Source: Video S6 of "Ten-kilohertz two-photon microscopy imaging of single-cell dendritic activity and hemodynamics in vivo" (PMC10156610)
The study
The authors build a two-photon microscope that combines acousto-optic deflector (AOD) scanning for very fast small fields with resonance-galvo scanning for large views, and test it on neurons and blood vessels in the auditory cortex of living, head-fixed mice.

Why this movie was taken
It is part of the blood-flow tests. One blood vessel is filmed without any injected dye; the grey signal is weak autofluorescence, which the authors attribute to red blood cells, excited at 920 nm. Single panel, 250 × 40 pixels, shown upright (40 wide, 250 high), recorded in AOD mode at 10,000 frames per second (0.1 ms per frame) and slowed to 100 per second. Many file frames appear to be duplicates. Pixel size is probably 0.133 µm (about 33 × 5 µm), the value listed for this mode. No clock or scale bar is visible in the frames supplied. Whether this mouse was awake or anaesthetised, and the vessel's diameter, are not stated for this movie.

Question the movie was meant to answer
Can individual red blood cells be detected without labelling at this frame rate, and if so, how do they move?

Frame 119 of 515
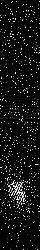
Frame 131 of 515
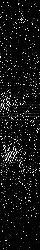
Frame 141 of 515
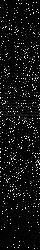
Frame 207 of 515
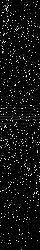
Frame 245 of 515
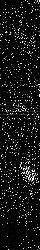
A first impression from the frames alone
Several cells turn in the same sense, from steeply oblique to crosswise, which looks opposite to the rotation expected from the measured shear. Seen: the sections of frames 118-119, 245 and 379 lie steeply oblique just beyond the dim end. Further on, the leader of 116-127 and the bodies of 250-255, 275 and 383 lie more crosswise. Established: in simple shear, a disc rotates with the local vorticity. Inference: flow is slower on the inflow side, so in-plane vorticity should turn these long axes toward the flow direction, yet they turn away from it, in the same sense as the paths bend. The earlier notes credited shear without checking the direction. A curving stream, along-stream compression where streams meet, or out-of-plane rotation could explain it. The main rival is optical: orientation tracks position in the field, so a position-dependent AOD point-spread shape could mimic a turn. The follower of 247-255 is ambiguous in sense.

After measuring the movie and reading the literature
Apparent turning of blood cells is probably blur
Bright blood cells filmed at 10,000 frames per second seem to turn from upright to crosswise, but what nearly all of them share is loss of a vertical stretch next to the dim end of the view, probably a scan defect, and there is no clear common sense of turning.

Red cells flowing through a bending cortical vessel appear here as faint bright patches that move about 7-8 pixels per 0.1 ms. The first reader saw several change from steep to crosswise after leaving the dim end, and suspected a common turn against the shear.

Two tests that would settle the cause, beads mapped across the field and a recording with the scan axis rotated, cannot be run on these files. What follows separates what is measured from what is inferred.

I tracked the patches and fitted each with a tilted ellipse in a moving frame. The leader of frames 116-130 does change as described, two other named bodies do so more weakly, and body 243-257 does not. Of eleven tracks, five turn one way and six the other; in S5 the split is twelve to twelve. Restricting to patches elongated at both ends gives three to two and four to four. The unknown scan direction matters: one correction yields a weak majority in the reader's sense (8 of 11), the other a reverse majority.

The patches do share a loss of height. Vertical variance falls in 9 of 9 testable tracks, to a median of one third, and in 12 of 13 in S5. It falls more than horizontal variance in 7 of 9 and 12 of 13. Further on, both shrink equally, so the one-sided loss belongs to the dim side. A rigid disc turning in the plane would keep its summed spread. Fixed shapes injected at every row were recovered correctly.

The dim zone is instrumental. Its edge lies at rows 205-209 in all six movies, in two different vessels, and below it the image wraps: bottom rows of S1 repeat the top rows (r=0.95). So each fast line resets there. With a 1 us deflector filling time in a 2.5 us line, about 100 of 250 rows could be scanned partly filled. That this stretches the focus is my inference; mixed patterns during such transitions are described elsewhere.

Several results go against it. Horizontal variance also falls in 7 of 9 main tracks. Rows 0-40, across the reset, show little blur. Dyed-cell shadows gave no support. The expected link between starting lean and turn sense held in 4 of 5 but only 4 of 8 in S5. A vessel dipping through focus remains possible. The shear premise is also unproved, since its interval includes zero.

The paper's text and Fig. 4 do not discuss orientation. I judge the common turn unsupported, the shared shape change probably a scan artefact, and individual tumbling possible in one cell.

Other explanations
1. Real tilt of cells or passage through the focal plane at a vessel-specific place: about 20% as main cause. For: a position-locked dip of the vessel would look alike; S4-S6 may show the same bend, so field and vessel position are not separated; horizontal variance also changes in the main movie. Against: the axis-specific loss abuts a proven instrumental zone and in S5 is along the scan axis only (horizontal ratio not significant, p=0.64).
2. True common in-plane rotation against shear: about 5%. For: the leader of 116-130, and a 3:1 and 5:2 majority if the scan ran left to right. Against: no majority otherwise, loss of summed variance in 9 of 9 tracks, body 243-257 keeps its angle. The shear premise is itself unproved here: cross-stream speed gradient -0.059 px/frame per px, 95% interval -0.205 to +0.071; in S5 -0.015 (-0.029 to -0.002).
3. Cell compression where streams meet: about 3%. Needs crosswise widening; not seen in the main movie.
4. Rolling-shutter skew: nearly constant, so not the trend, but its unknown sign shifts absolute angles and the turn counts.
5. Fit bias from dimness: not supported by injection.

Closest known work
Nearest opened: PMC8553788 (opened): acousto-optic holography; during a transition the AOD carries a mixture of old and new patterns for one transit time, giving uncontrolled diffraction. Same physics; differs in being light patterning, not chirped imaging of cells. What is left is only this instance: a likely effect on red-cell shape in this microscope's movies.
PMC10156610 (opened): source; gives transit and line times, no orientation analysis or field map.
PMC7308460 (opened): random-access AOD two-photon; defines access time as beam width over sound speed; no continuous line scan or blood.
PMC9191662 (opened by keyword): kilohertz two-photon cortical blood flow; passages found concern speed profiles, not cell turning.
PMC8767062 (abstract only): red cells flip-flopping in shear in vitro; real rotation, different setting.

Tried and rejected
Kymograph speed against row in the dyed capillary: lag saturated at one kept frame. Frequency and vertical correlation of dyed-cell shadows against row: mean frequency rose instead of falling at rows 200-210, noise-dominated, no support for blur. S4 width by row: too few fits. Within-track speed against row: no simple scan-stretch curve. One static spot in S4 (row 164; vertical SD 4.2, horizontal 2.5 px) is of unknown true shape. My first claim that turn sense follows initial tilt was checked and withdrawn as a general rule.

